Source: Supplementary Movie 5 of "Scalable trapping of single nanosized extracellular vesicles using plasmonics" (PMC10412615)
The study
The authors build a chip of gold nanohole arrays on sapphire, each array surrounding a circular void with a double nanohole aperture at its centre. They test how an a.c. electric field and a focused laser act on single vesicles in a microfluidic channel. No living cells are filmed.

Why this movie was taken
It tests control of vesicles by changing the laser power and where the laser is focused on the chip. Purified exosomes are FITC-labelled and imaged by fluorescence, so a vesicle should be a small bright spot. Each void is one trapping site. On-screen text gives the a.c. state or frequency (3.5 kHz when on) and the laser state and power; 6.3 mW and 25 mW are used. The 973 nm laser is aimed at an aperture or at the nanohole array outside a void. The red circle probably marks the laser position, but this is not stated. The chip can shift in view, as the stage can be moved. Single panel; no scale bar or clock in the frames seen.

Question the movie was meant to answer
How do the positions of vesicles on the chip depend on the laser power, the laser position and the a.c. field?

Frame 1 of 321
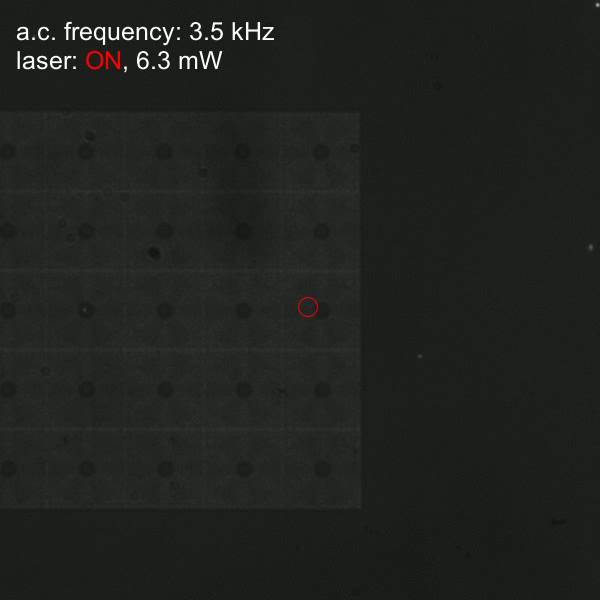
The actors are exosomes, membrane-bounded vesicles that cells secrete, typically about 30–150 nm across. They are purified here, so the forces on them are physical, with no cell steering them. Their lipid membranes carry proteins, generally with net negative surface charge, and FITC lets a vesicle too small to resolve appear as a spot. In related devices, an a.c. field drives electro-osmotic flow along the patterned gold toward each void, where converging flows can hold a vesicle near the centre, balanced by attraction to the surface. A laser can add a short-range optical pull at the double nanohole, while heating of the gold can drive longer-range electrothermal flow when the field is on. The experiment asks which influence sets vesicle position as laser power and aim change.

Now the field is at 3.5 kHz and the laser is on at 6.3 mW. One void, three sites from the marked spot in the same row, holds a faint spot, probably a trapped vesicle. The circle, probably the laser, overlaps the edge of the last void in that row, but no clear vesicle sits there. A few spots lie beyond the array. One frame cannot show whether any are moving or stuck, so trapping remains unproven.

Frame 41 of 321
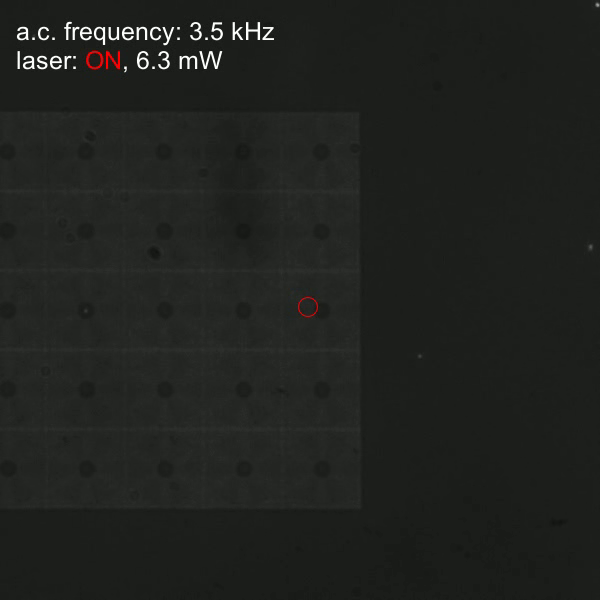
The exosome stays in its void throughout this interval, so some force is holding it or it has stuck to the surface. A free vesicle this small would be expected to diffuse away or be carried off by flow. Its spot wanders by only a few per cent of the void's width, ending nearer the centre. Small as it is, that wandering is more than ten times larger than the jitter of a stuck spot beyond the array, so it is real movement. It favours Brownian motion in a soft trap over firm adhesion, though a loosely tethered vesicle could also wander.

The marked laser position is three sites away, so a short-range optical pull there cannot explain the hold. Converging a.c. electro-osmotic flow is the likelier cause. At 6.3 mW, any laser-driven electrothermal flow is evidently too weak at this distance to dislodge the vesicle. The spots beyond the array stay in place, and they are probably vesicles or debris stuck to the surface. A change in field or laser is still needed to confirm trapping.

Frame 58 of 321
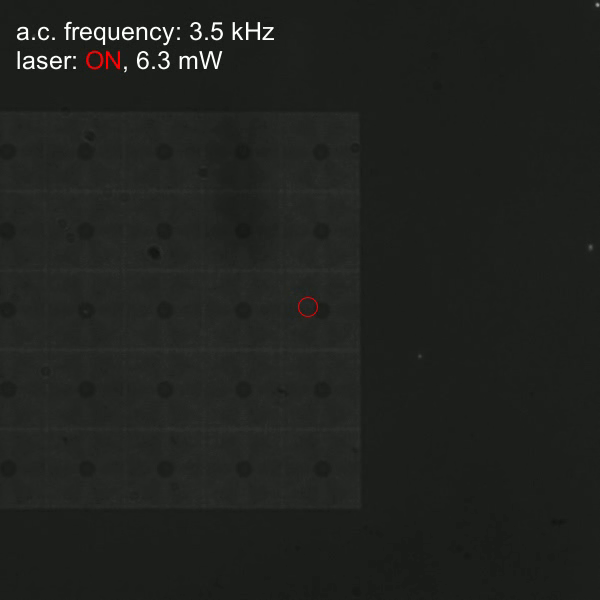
The exosome is still held in the same void, with the field at 3.5 kHz and the laser at 6.3 mW. Its spot wavers around the void's centre and turns dimmer and more smeared over the last two exposures, losing roughly a third of its peak brightness or more. A stuck spot on the chip beyond the array stays put, compact and just as bright. That contrast favours a vesicle jiggling in a soft trap over one glued to the surface, since thermal motion sideways or in height would blur and dim its signal. Camera noise cannot explain it, and because the stuck spot keeps its brightness, neither can a loss of focus over the whole chip. The vesicle has not escaped, and a smear this sudden need not mean photobleaching.

No new vesicle appears in the neighbouring voids, including the one beside the marked spot, so capture is probably limited by how rarely vesicles drift within reach of the flow.

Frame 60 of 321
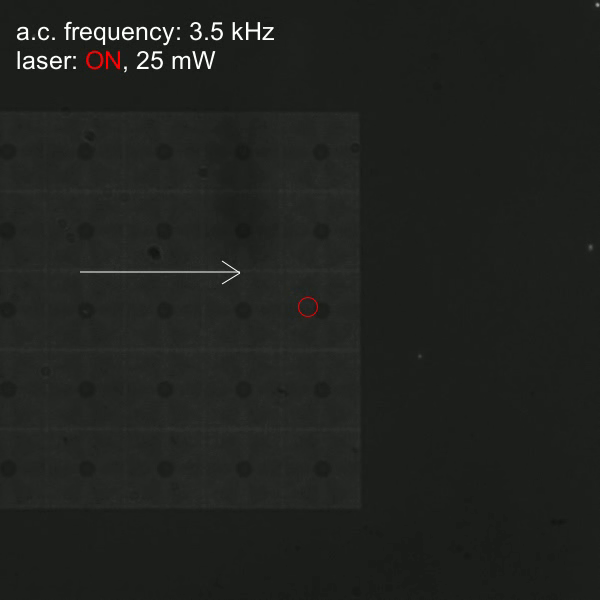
The exosome is about to meet a roughly fourfold stronger laser, since the on-screen power has just risen from 6.3 to 25 mW with the field still at 3.5 kHz. Its spot is still in the same void, but only the caption is new: the fluorescence exposure is the one already shown before the switch. The vesicle's response therefore cannot be judged yet, and its unchanged position is no evidence that the trap withstands the higher power.

Absorbed light heats the gold and adjacent water roughly in proportion to power. The temperature gradient makes the water's permittivity and conductivity uneven, so the a.c. field can push on the fluid itself. The resulting electrothermal flow should strengthen about fourfold and, near the surface in related devices, draws liquid toward the hot spot. The new arrow points along the row toward the marked laser position, probably showing the expected drag or transport direction; it is not evidence of motion. If that drag exceeds the void's hold, a trapped vesicle should leave in that direction, whereas a firmly stuck one should stay.

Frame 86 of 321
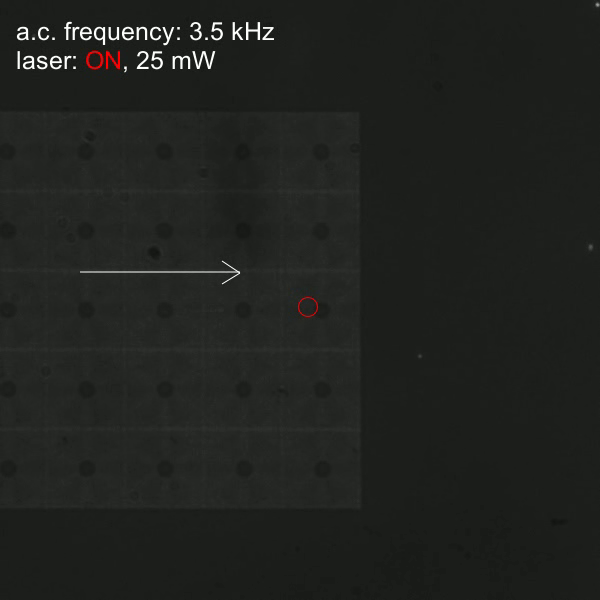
The exosome has left its void and is being carried along the row toward the marked laser position, so it was trapped rather than glued down. It starts to move in the first new exposure at 25 mW and crosses the next void without slowing; its streak is now about halfway to the one after, with its leading end nearly three-quarters of the way. The faint signal is drawn out along the direction of travel, as expected for a vesicle moving during each exposure.

The exosome also speeds up, more than tripling its pace, from about an eighth of a void spacing per exposure to over two-fifths. The slow start may partly reflect escape from the first void's inward flow. The continued rise fits electrothermal flow converging on heated gold, where drag strengthens closer to the source; a uniform channel flow should not accelerate it this way. The optical pull is too short-ranged to act here. Drag has probably overcome the inward a.c. electro-osmotic hold, both at the original void and at the one it crossed. The spots beyond the array stay put, consistent with adhesion, although the flow may be weaker there.

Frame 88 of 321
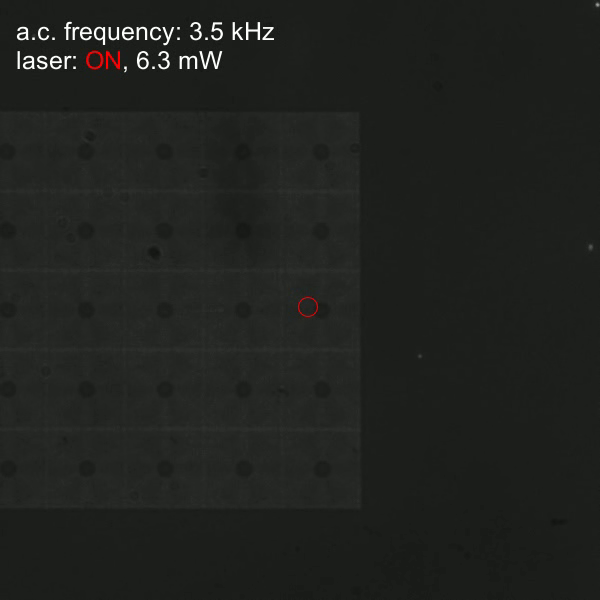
The exosome is caught mid-transit between two voids just as the laser drops from 25 back to 6.3 mW with the field still at 3.5 kHz, so the driving flow should have weakened but its response is not yet visible. Its faint signal keeps the same place and the same stretched shape as before the switch. A halted vesicle should shrink to a compact spot, so the movie has probably repeated one exposure here, and this is not evidence of stopping.

Heated gold and water at this scale should cool within milliseconds, and a particle this small has essentially no momentum, so electrothermal drag should fall about fourfold almost at once. At that power the original void could hold the vesicle. The exosome lies slightly past the midpoint, closer to the next void toward the laser, so a.c. electro-osmotic flow should probably draw it in there; renewed motion into that void would support this.

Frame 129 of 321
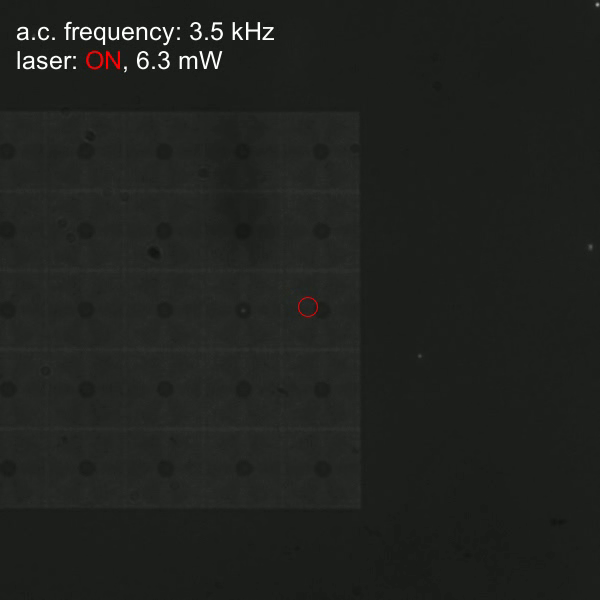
The exosome has been recaptured, now in the void it was approaching, the last one before the marked laser position. In the first new exposure after the drop to 6.3 mW its streak already ends at the void's centre, and in the next its signal is a compact spot there. It stays for the rest of the interval, so the weaker laser no longer carries it past a void.

Converging a.c. electro-osmotic flow, which does not need the laser, probably drew it in once the electrothermal drag fell. The new site is a stricter test than the first, being less than one void spacing from the laser, where that drag should be stronger. At 25 mW the vesicle crossed a void about twice as far away; at 6.3 mW it is held even here. Laser power thus seems to switch the balance between transport and trapping. Its small wandering, again about as large as in the first void, fits a soft trap, but adhesion at this new site still needs a release test.

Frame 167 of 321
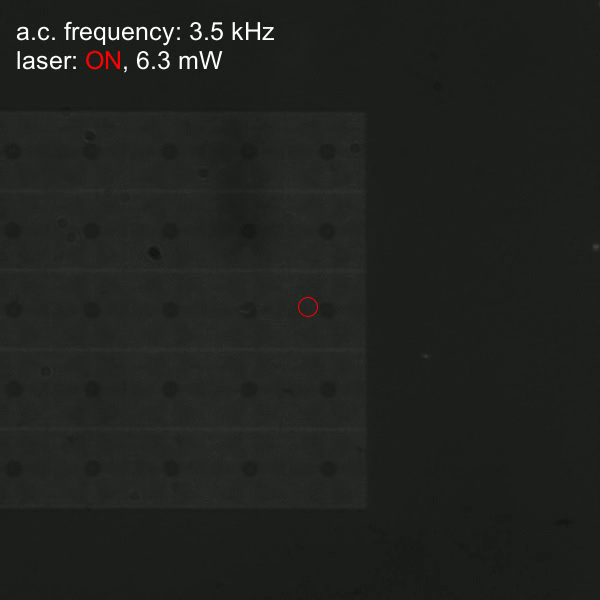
The exosome stays held in its new void at 6.3 mW for almost the whole interval, so the trap is stable even less than one void spacing from the laser. Its spot wavers only slightly, and no other vesicle joins it.

At the very end the chip itself starts to move: voids, array edge and the stuck spots beyond the array all shift together by less than one void's width, while the marked laser position stays put. The exosome goes along but lags, as a dim streak reaching from its old position almost to the centre of the shifted void. A stuck spot in the same exposure is only slightly widened and already sits at its new place, so blur from the chip's motion does not explain the streak. Extra electrothermal pull should have displaced the vesicle the other way. The lag therefore favours a vesicle held softly by flow, which slips behind its void and is drawn back, over one glued down, although it rests on a single exposure.

Moving the chip re-aims the laser, which now sits closer to the occupied void. Whether the exosome settles back at the centre will test the hold.

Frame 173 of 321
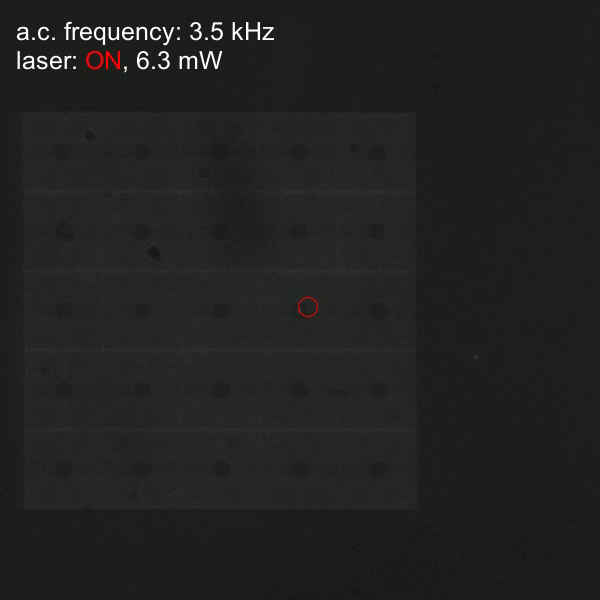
The exosome probably rides along with its void as the chip moves, which brings that void almost under the laser at 6.3 mW. While the chip is moving fast, a faint streak stays with the occupied void, about midway between its two neighbours, so the flow trap, which is fixed to the gold pattern, seems to carry its vesicle with it. A stuck spot beyond the array is drawn out over much the same distance in this exposure, so the streak's length here comes mostly from the chip's motion. Riding along would also suit a stuck vesicle, so this exposure does not separate trapping from adhesion.

By the end, the chip has shifted about two-thirds of a void spacing and the marked laser position overlaps the edge of the occupied void. The exosome is not distinguishable there at this moment, but the circle covers part of the void and the signal was already dim, so escape is not shown. If the laser reaches the central aperture, the double nanohole's short-range optical pull could begin to contribute; heating at this power probably adds little flow.

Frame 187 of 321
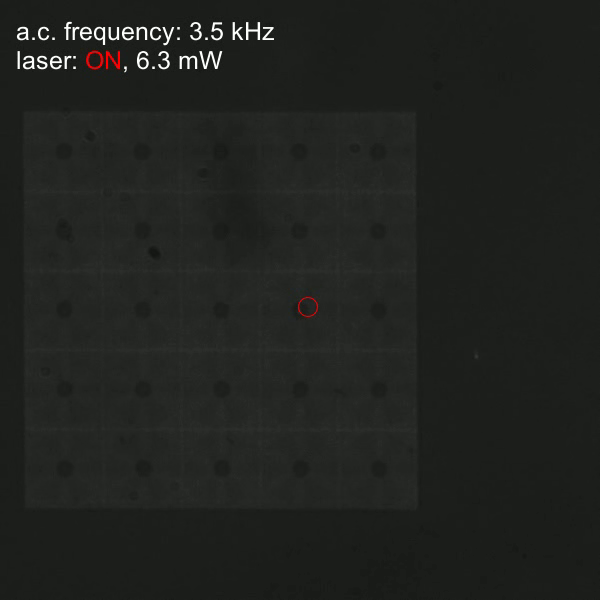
The exosome is still held in the void it occupied before the chip moved, with the field at 3.5 kHz and the laser at 6.3 mW. Once the chip pauses, leaving the marked laser position over the edge of that void, its faint spot becomes visible again near the void's centre, beside the rim of the circle. It has therefore come through a shift of about two-thirds of a void spacing together with its void, as expected for a.c. electro-osmotic flow fixed to the gold pattern, although a stuck vesicle would ride along too.

At the end the spot fades from view again just as the stuck spot beyond the array becomes drawn out across the row. The chip has begun a second movement, so blur of an already dim FITC signal is the likelier cause than escape or bleaching.

The laser no longer competes with the void's hold from a distance. In the companion Supplementary Movie 4 of the same study, 6.3 mW on one void leaves a vesicle in the next void undisturbed, so electrothermal flow probably adds little here. The optical pull would contribute only if light reaches the double nanohole and the vesicle lies very close to it.

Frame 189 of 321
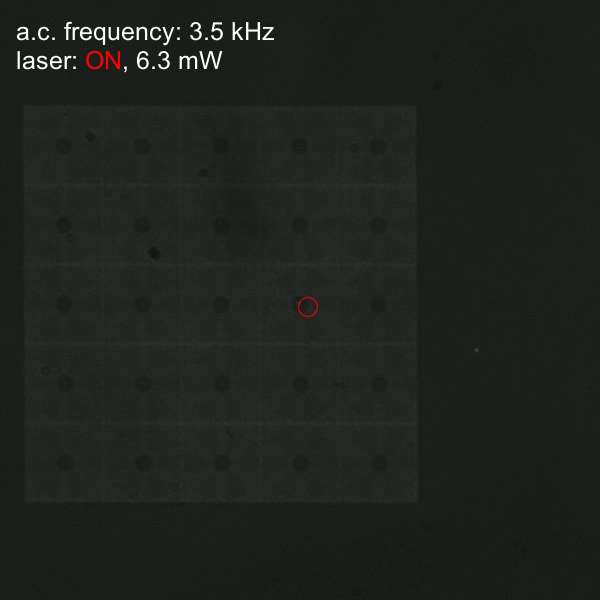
The exosome is probably still held in its void at 6.3 mW. A faint compact point shows again close to the void's centre, at the rim of the marked laser position. The point is very dim and partly overlapped by the circle, but it favours continued holding over loss or complete bleaching.

The chip has shifted again, by less than a tenth of a void spacing and across the row. The stuck spot beyond the array moves with it and sharpens from a streak along that direction into a point, so the vesicle's brief fading came from motion blur.

Following the void again suits a.c. electro-osmotic flow tied to the gold pattern, but adhesion would look the same. The laser still sits at the void's edge, so an optical pull at the double nanohole is not shown.

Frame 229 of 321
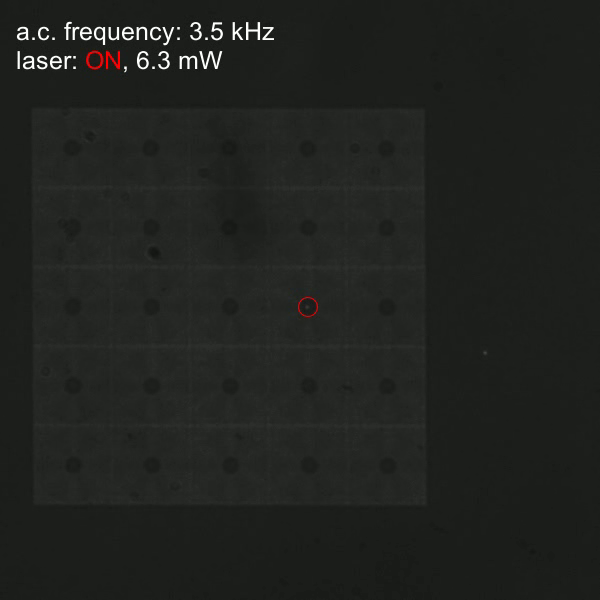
The exosome is still in its void, confirming continued holding. Small chip movements, along the row and then across it, centre this void under the marked laser position. The FITC spot stays within the void throughout and ends compact, close to its centre and as bright as before the chip moved, so little labelled material has been lost or bleached.

The laser is now probably on the double nanohole at 6.3 mW, so the optical near-field pull can contribute for the first time, on top of the a.c. electro-osmotic hold. Electrothermal flow, if any, should also converge here, but the authors describe heating at this power as too weak to generate it. Any outward push from local heating is evidently too weak to eject the vesicle.

With the field still at 3.5 kHz, optical trapping, flow trapping and adhesion all predict this position. Turning off the field with the laser on, and then the laser, would separate them.

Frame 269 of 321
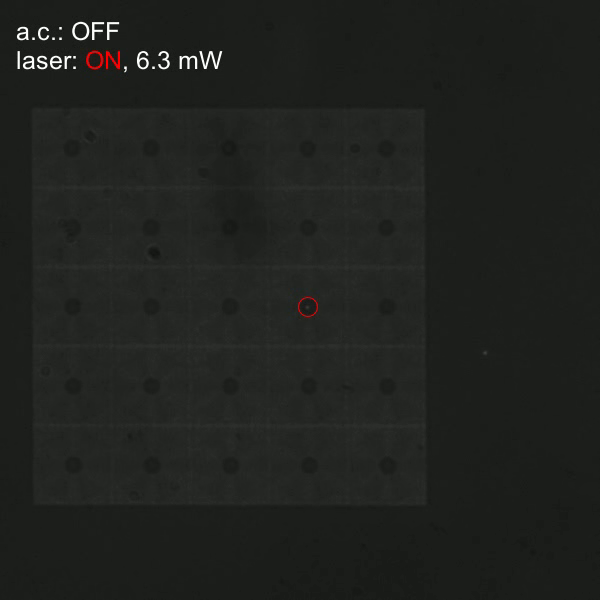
The exosome stays at the void's centre after the a.c. field is switched off, so flow is no longer what holds it. Without the field, a.c. electro-osmotic flow should stop almost at once. Laser-driven electrothermal flow should stop too, because it needs the field acting on heated water. A free vesicle about 100 nm across would then be expected to diffuse a few micrometres within a second or so, yet the FITC spot remains compact and in place over the eight frames, about three fresh exposures, after the switch. Under the centred laser the vesicle already wandered less than half as much as when flow alone held it, and losing the field does not loosen it.

The best remaining candidate is the optical near-field pull at the double nanohole, with the laser still on at 6.3 mW. The flows probably delivered the vesicle to within reach of this pull, which acts over only a small distance. In the companion Supplementary Movie 4, vesicles in unlit voids start to leave in the first exposure after the field goes off, while the one under a 6.3 mW laser stays. Adhesion to the gold or sapphire would look the same here, and attraction along the heat gradient could also contribute. Release when the laser goes off would favour a laser-dependent hold over adhesion.

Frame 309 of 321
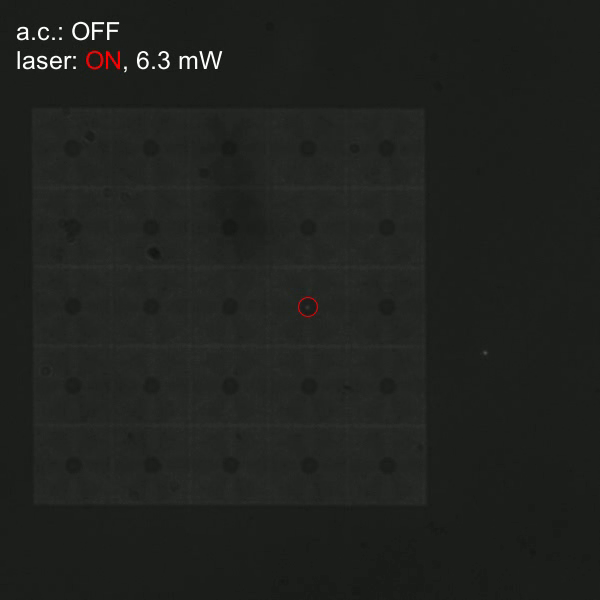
The exosome remains held at the void's centre for another 40 frames without the a.c. field, so this is a sustained hold and not a brief delay before diffusing away. Its FITC spot stays compact and keeps its place relative to the void. Small changes in its brightness come and go and are within camera noise, so they reveal neither escape nor bleaching.

With the laser still at 6.3 mW and the field off, the optical near-field pull at the double nanohole remains the best candidate. This pull grows with how strongly the vesicle's lipid and protein contrast optically with water, and it must outweigh thermal jostling to hold for this long. Heat-driven attraction could still add to it.

Longer residence does not exclude adhesion, which may even become more likely as the membrane stays close to the surface. The vesicle's earlier release at 25 mW came from a different void, so it cannot rule out sticking here. The laser has not yet been switched off, so that test is still missing.

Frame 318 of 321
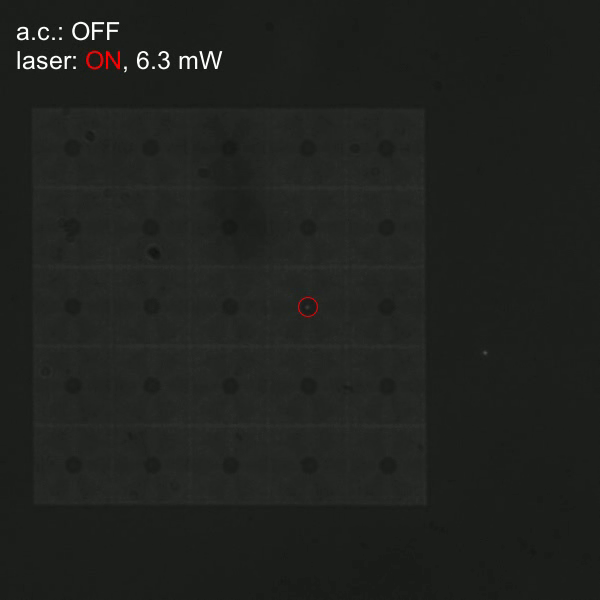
The exosome did not visibly change. With the a.c. field off and the laser at 6.3 mW, its compact FITC spot stays at the centre of the void, within the marked laser position, and no other vesicle joins it. The hold has now lasted at least 56 frames without the field, with no resolvable drift, so whatever confines the vesicle does not need a.c.-driven flow.

The optical near-field pull at the double nanohole remains the best candidate, but adhesion predicts the same picture. Only three frames remain and the laser is still on, so a release test is unlikely to be seen here.

Taken together, the movie supports a division of labour: stronger laser heating with the field on transports the vesicle, a.c. flow probably parks it in a void when laser power drops, and the laser at the aperture probably keeps it there once flow stops.

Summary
An exosome is a passive, membrane-bounded particle, so physical forces set its position. In frames 1–58, with the field at 3.5 kHz and the laser at 6.3 mW three void spacings away, one FITC-labelled exosome stayed in its void, probably held by converging a.c. electro-osmotic flow. It wandered far more than a stuck spot did, as in a soft trap. The laser rose to 25 mW around frame 60. The exosome left in the first new exposure, crossed the next void without slowing and sped up toward the laser, as expected if electrothermal drag had overcome that hold. Power dropped to 6.3 mW around frame 88, and by the next new exposure the exosome had reached the void it was approaching, where it settled. From about frame 165 the chip moved; the exosome briefly lagged behind its void, then travelled with it, and by frame 229 that void was centred under the marked laser position. The field went off at frame 261. The exosome stayed to the end of the movie, probably held by the optical near-field pull at the double nanohole, although adhesion would look the same.

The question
The movie answers the question partly. Laser power is the clearest part: with the field on and the laser off-site, 6.3 mW left the exosome parked (frames 1–58 and 93–164), whereas 25 mW carried it toward the laser (frames 61–88). Travel was toward the laser, but only one off-site laser position was tried at 25 mW. Aligning the laser with the occupied void let the exosome remain after the field was turned off (frames 261–321). The field's role is less certain from this movie alone, because 25 mW was never tried without it and the field was never turned off with the laser away from the void. The companion Supplementary Movie 4 fills the second gap: there, vesicles in unlit voids leave soon after the field goes off, while one under a 6.3 mW laser stays. The laser stayed on throughout here, so adhesion at the final site is not excluded. This is one exosome in one run.

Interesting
1. The exosome more than tripled its pace as it neared the laser and passed a void without slowing. A void's capture may therefore have a drag threshold, which could vary with vesicle size or surface charge. The acceleration is sure; the dependence on vesicle properties is a guess. Tracking sized vesicles of known zeta potential over stepped powers would test it.

2. The exosome wandered less than half as much once the laser was centred on its void, and turning off the field did not loosen it. That fits a stiffer optical hold replacing the flow trap, but adhesion would also quieten it. The narrowing is fairly sure, the cause open. Measuring wander at stepped laser powers, then releasing the vesicle, would separate them.

3. The FITC spot kept its brightness under the centred laser, so gross loss of labelled material is unlikely. Membrane integrity is unknown, because FITC may mark surface protein, and the spot could even be an aggregate. A lumenal dye with a tetraspanin antibody, and detergent as a lysis control, would test identity and leakage.

